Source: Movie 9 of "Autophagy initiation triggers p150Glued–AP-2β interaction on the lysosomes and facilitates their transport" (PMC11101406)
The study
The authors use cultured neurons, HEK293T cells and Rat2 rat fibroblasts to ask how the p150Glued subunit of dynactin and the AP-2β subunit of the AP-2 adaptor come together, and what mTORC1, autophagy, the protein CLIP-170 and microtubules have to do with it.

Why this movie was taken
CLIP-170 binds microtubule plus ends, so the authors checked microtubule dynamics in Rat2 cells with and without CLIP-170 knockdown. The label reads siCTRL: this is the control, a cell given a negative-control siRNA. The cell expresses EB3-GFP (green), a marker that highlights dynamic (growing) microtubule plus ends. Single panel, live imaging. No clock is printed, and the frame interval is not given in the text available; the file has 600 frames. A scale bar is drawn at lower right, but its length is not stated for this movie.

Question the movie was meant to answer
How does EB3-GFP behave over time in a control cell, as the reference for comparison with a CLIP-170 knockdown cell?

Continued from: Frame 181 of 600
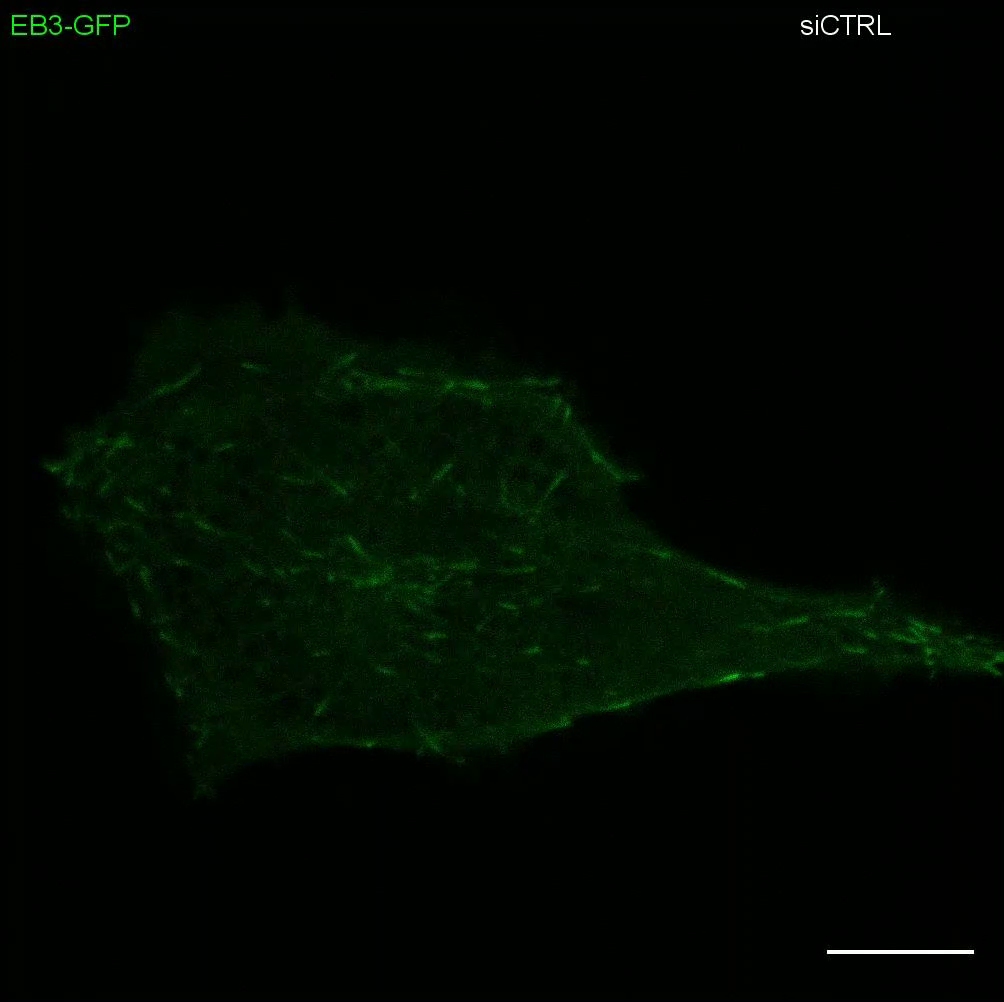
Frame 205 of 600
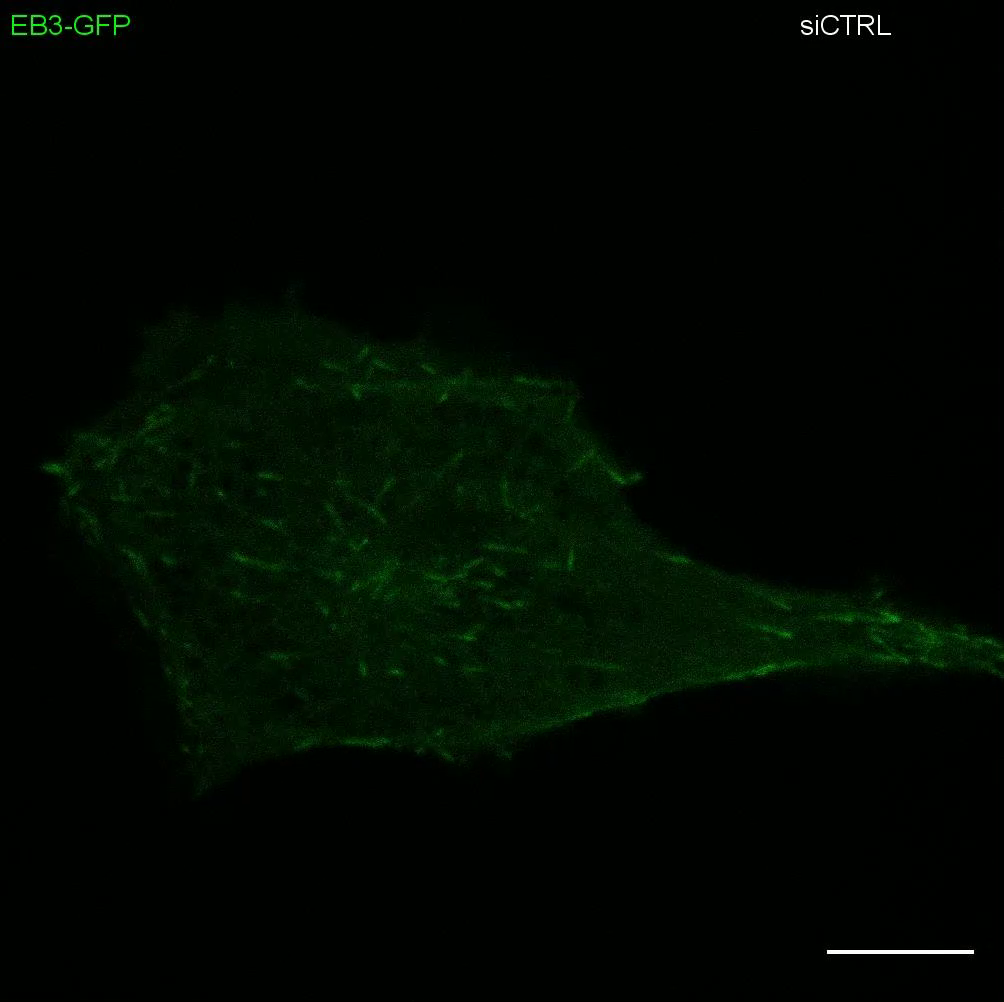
The aster keeps feeding microtubules to both sides of the cell. EB3 comets on the process side of the focus spread outward as its bright core becomes more diffuse, while a long comet on the other side advances steadily away from the process.

Two plus ends in the mid-cytoplasm pass in opposite directions on nearly parallel courses: one grows outward from the focus, and the inward-growing end continues toward it. Microtubule polarity is therefore locally mixed. A nearby outward-growing end stays lit and advances at about half the pace of the long comet, so growth rate differs between microtubules in the same cell.

Along the far side, the EB3 line weakens as short comets appear in the thin lamella beyond it, pointing in varied directions. I called this line the cell edge, but part of it lies inside the edge, so a cortical actin bundle may guide microtubules there, with some ends escaping past it. At the base of the process, EB3 continues to shift along the near margin toward the process.

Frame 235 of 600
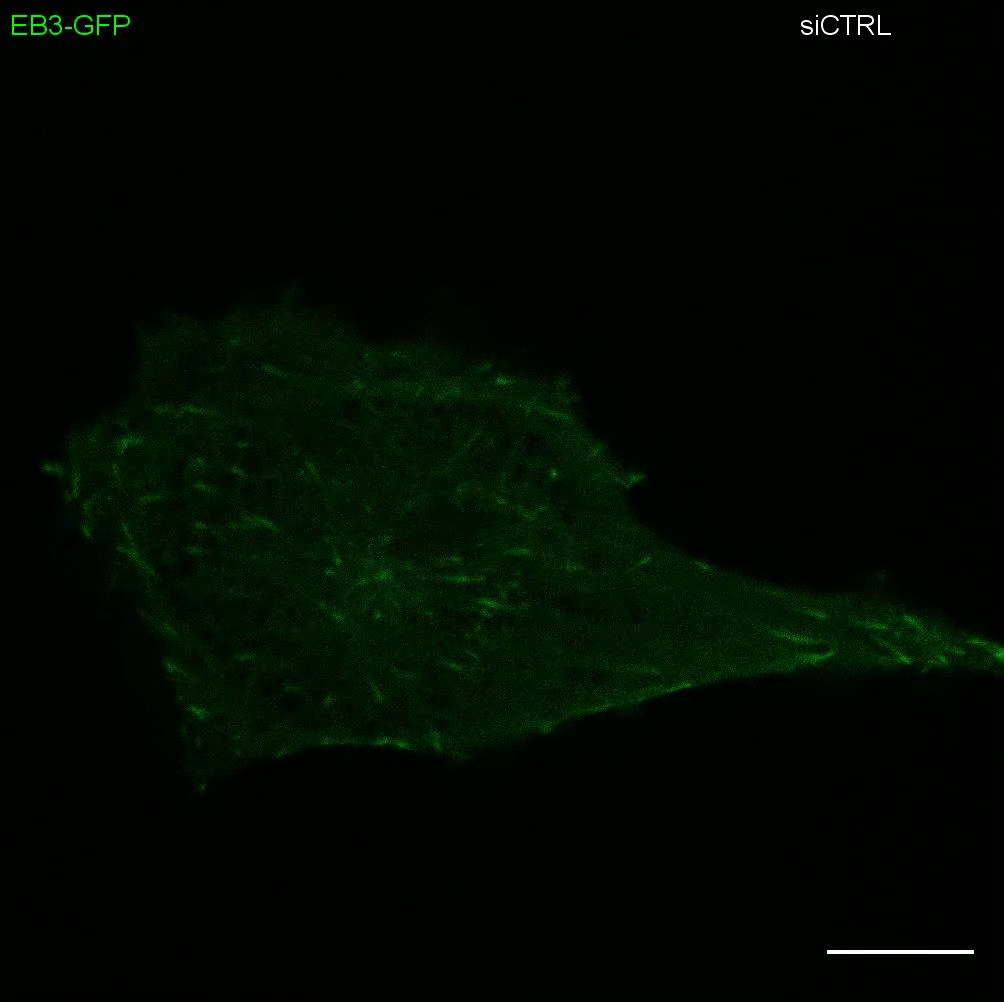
The aster is directing a group of plus ends toward the process. EB3 comets on that side of the focus draw out into a sheaf of nearly parallel streaks and advance together. By the end the sheaf has thinned at its base and the focus looks compact again. Parallel microtubules probably help guide one another here, though the cell's tapering shape could also align them.

Growth rates differ between neighbours. One end above the focus grows steadily toward the far side before dimming in mid-cytoplasm, while the slower outward-growing end stays lit and continues at about half the pace of the sheaf. At the mouth of the process, an inner comet and the streak along the near margin converge, funnelling microtubules into it.

EB3 thins along the shoulder's slanted margin but persists at its projection, as it does at the opposite pointed corner. A small spot also appears at the lower corner, suggesting that plus ends now reach that tip too.

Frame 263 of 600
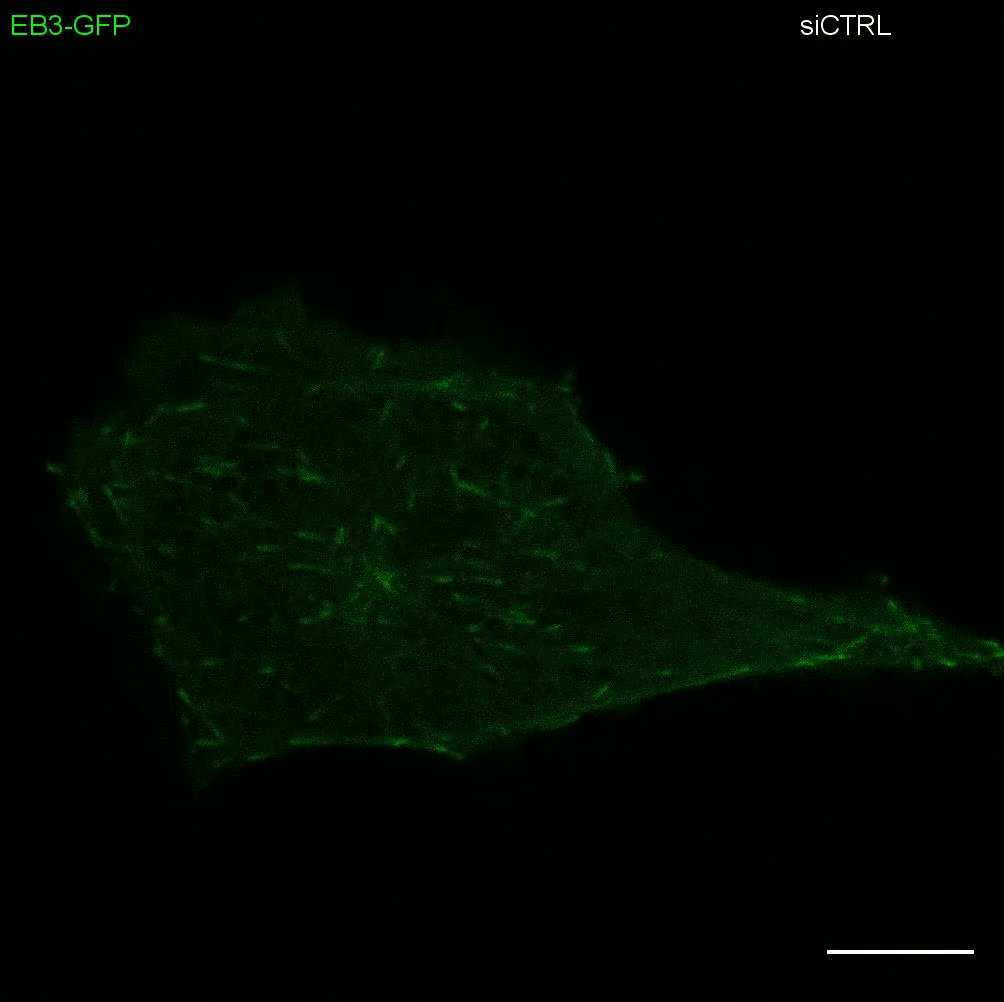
The aster now adds growth toward the far side, and one of its microtubules crosses another growing the opposite way deep in the cytoplasm. From early in the interval an EB3 streak extends from near the focus in that direction and then stalls. A second end arrives from the far side, passes its tip and keeps advancing obliquely inward, so the two form a chevron. The moving arm shows that this is two microtubules of opposed polarity meeting, rather than one bending around an obstacle.

Ends in the sheaf still point toward the process, though some gain little ground, so growth rates vary even within a bundle.

In the lamella beyond the far line, a plus end grows away from the process, parallel to that line, and its EB3 streak lengthens. A near-perpendicular comet approaching the near margin instead fades at or just short of it, probably by pause or catastrophe. EB3 returns along the shoulder's slanted margin, again favouring repeated arrivals, while the lower tip loses its spot, so occupancy there was brief.

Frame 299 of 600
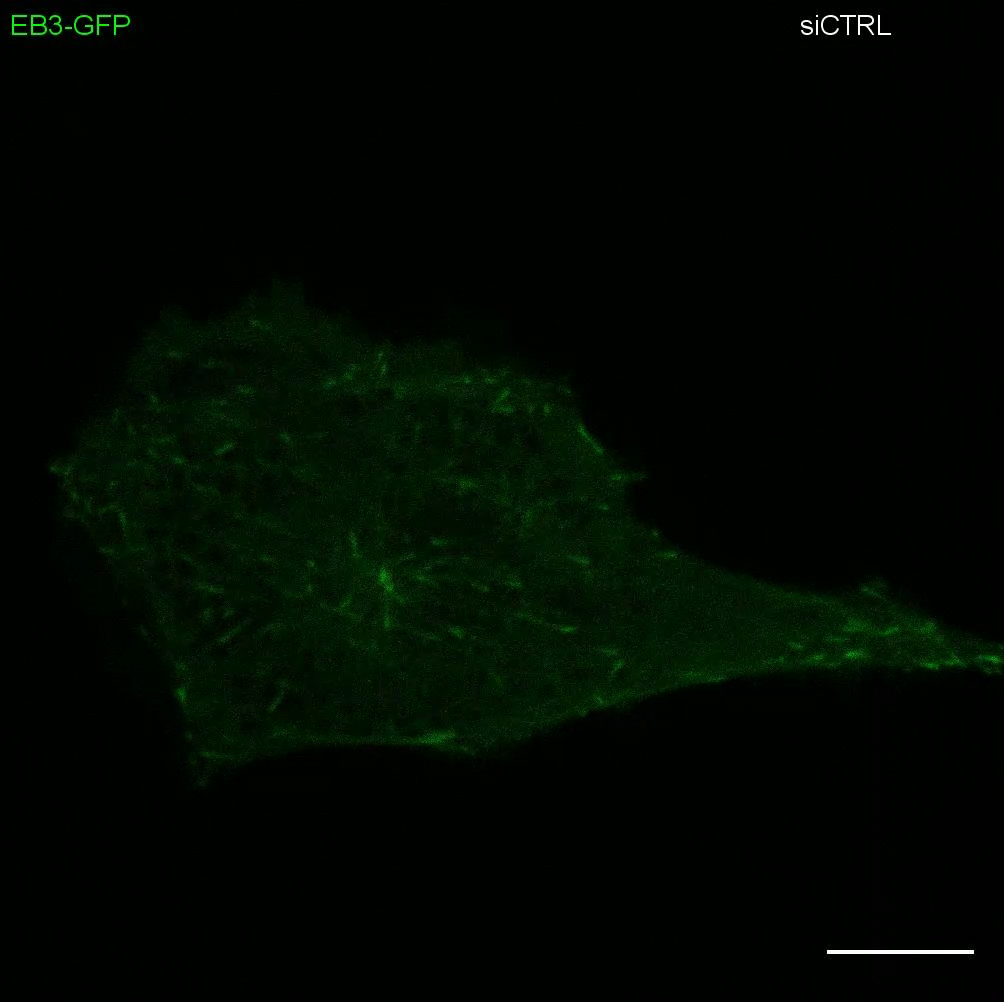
The aster shifts from feeding mainly the process to sending plus ends out in nearly every direction. EB3 comets first crowd the focus. Later, distinct arms surround a compact core, including one streak toward the near margin and another toward the far side. Curved streaks still lead toward the process, while oblique comets spread through the cytoplasm opposite it. The sheaf was therefore probably a passing bias in release or guidance, not a fixed polarity of the centrosome.

The chevron between the focus and far side breaks up early. Its inward-growing arm gains a little more ground and then both arms fade, as expected when two ends that merely crossed stop growing or leave focus.

EB3 brightens along the shoulder's slanted margin and stays there, while short comets gather near its upper corner, consistent with continued arrivals. In the process, the long edge streak gives way to separate comets, again pointing to overlapping plus ends.

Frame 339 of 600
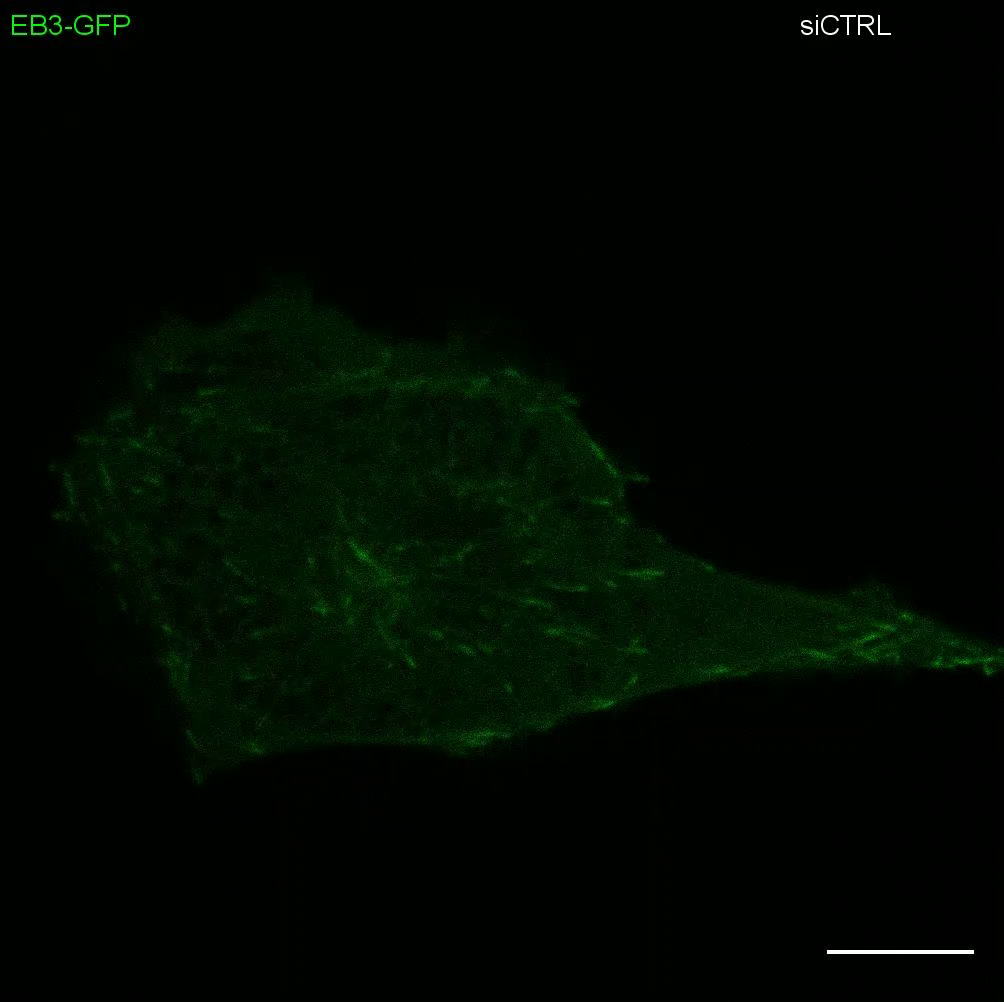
The aster loses its all-round pattern and becomes organized along one oblique axis. The compact focus draws out into a bar, then EB3 streaks extend from opposite ends of it, one toward the far side and one toward the near margin. Plus ends probably left in both directions along that line. The far-side part is bright but advances little, so slow growth, successive ends reusing a track, or a slight drift or tilt of the centrosome could all contribute.

Growth toward the process also resumes as long, nearly parallel comets, several now reaching its base. This bias therefore recurs, and my description of the earlier sheaf as a passing one understates it; guidance by the tapering cell or existing microtubules would explain its return.

At the shoulder's upper corner, EB3 segments briefly crowd into a loop and then disperse, while the streak on the slanted margin extends toward the projection. Plus ends thus keep following that edge. Within the process, oblique comets cross, so its microtubules are not one tight bundle.

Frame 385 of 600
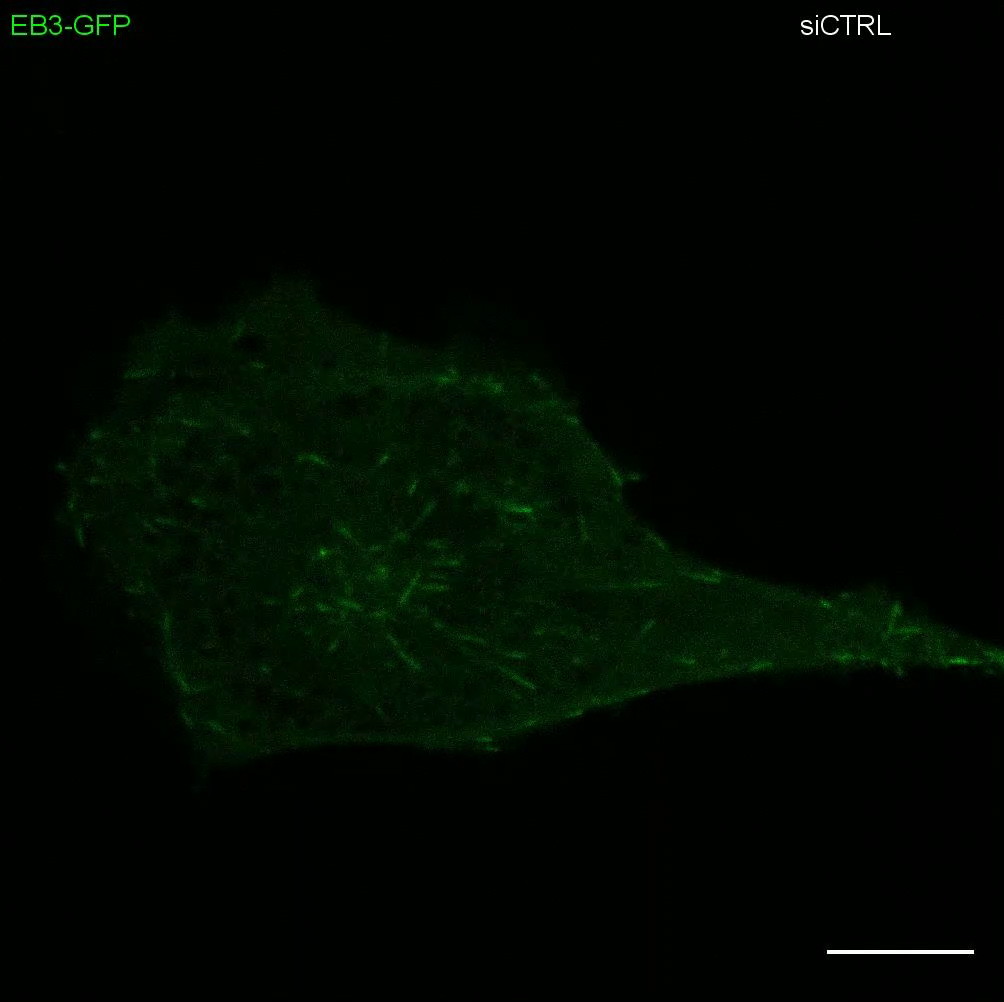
The centrosomal region returns to sending microtubules out all around, and a wave of plus ends now moves away from it. The oblique bar breaks up early into a loose ring of short EB3 comets. These sort into distinct arms that lengthen and separate, leaving the middle less bright. Because the aster stays centred in nearly the same place, the bar was more likely aligned growing ends than a drifting centrosome. By the end, one line of comets points toward the shoulder, a cluster of short parallel ones toward the process, and others toward the near margin.

Growth speed still differs between ends: a bright comet between the focus and the shoulder advances without pausing, but somewhat more slowly than most ends growing toward the process.

At the shoulder, EB3 along the slanted margin shortens toward the projection, probably as ends run out the edge faster than new ones arrive. In the far lamella, a small EB3-free hole is faint at the start and soon darkens and persists, perhaps a vacuole or macropinosome excluding cytoplasm, and a plus end grows close beside it.

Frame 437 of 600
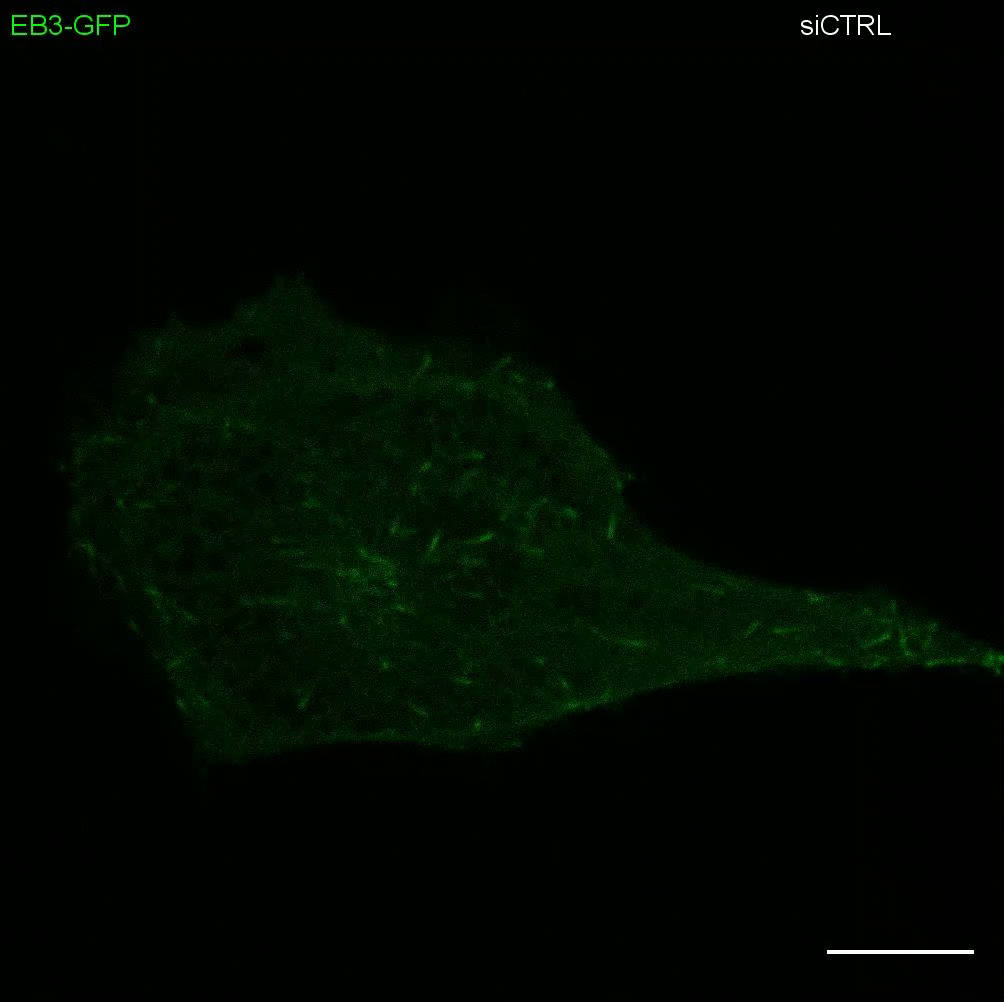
The aster sends its wave of plus ends outward and then refills. EB3 comets move off the focus and leave it diffuse by mid-interval; later a compact core of short comets reappears in almost the same place. Growth from one centrosome in loosely timed rounds would explain this dip and recovery, although chance variation or focal shifts could too.

One end grows slowly toward the side opposite the process, its streak lengthening as it dims, while others advance in a group toward the shoulder. The bright comet between focus and shoulder persists and keeps the same steady pace before its streak bends and breaks up.

Two comets now cross the far line obliquely into the lamella as EB3 along that line weakens, so the line guides some microtubules without blocking others. The slanted shoulder margin stays lit with EB3, then empties, and a plus end appears late just beyond its projection. The EB3-free hole stays dark throughout, so it is a lasting compartment; a vacuole or a persistent macropinosome would both fit.

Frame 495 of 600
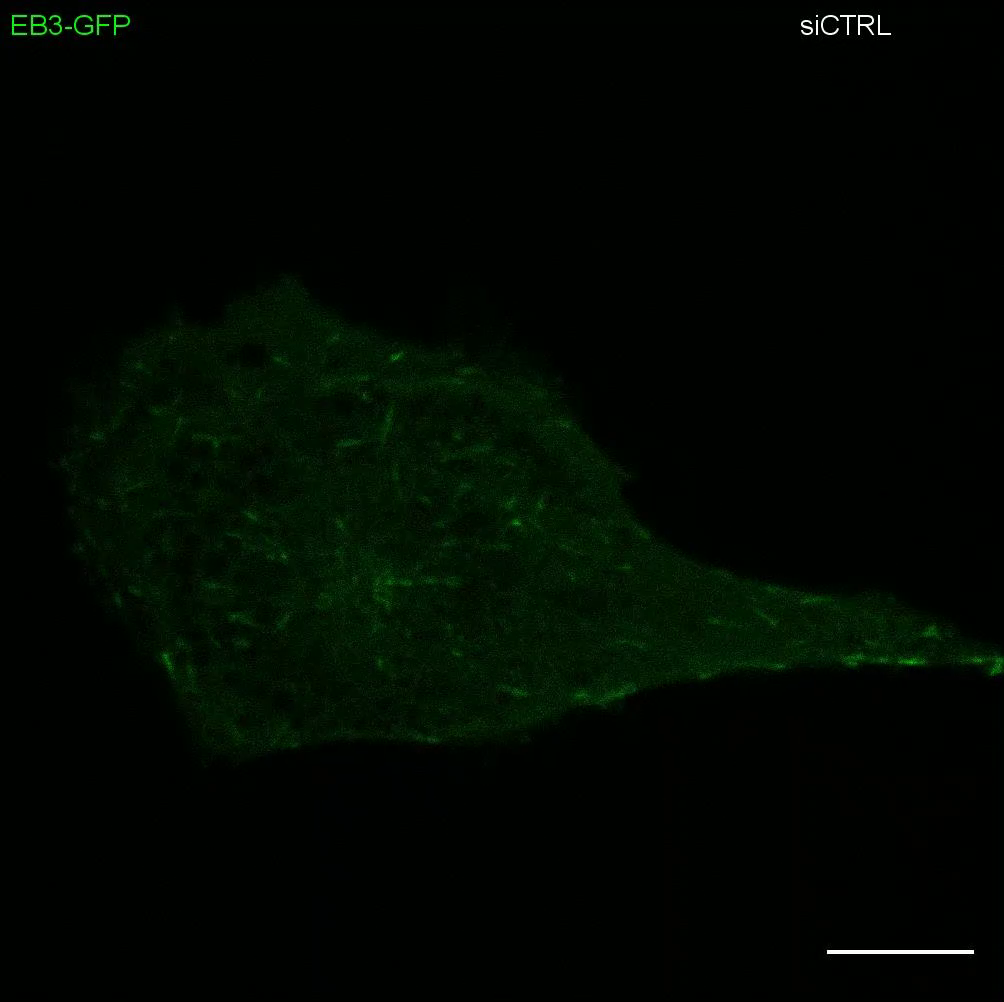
The aster completes another round of outgrowth and begins to refill. EB3 comets near the focus lengthen into arms, two of them close together and pointing toward the process. These disperse, and the core turns diffuse. Later a line of comets leads from the same focus toward the process, probably successive ends following one track.

Between focus and shoulder lies an oval that holds little EB3, and plus ends run along its rim. One advances along the side nearer the far edge with a drawn-out streak, bends near the top and fades, while another follows the opposite side. The oval may be a large organelle or the underside of the nucleus; either would steer microtubules around it. Another end in the upper cell body advances late toward the far side.

At the base of the process, an oblique plus end reaches the near margin and merges into its lengthening streak. Farther along, crossing comets give way to bright EB3 along the same edge, consistent with deflected ends continuing toward the tip. The shoulder's slanted margin stays largely empty and its projection loses EB3 by the end, while comets persist in the far lamella.

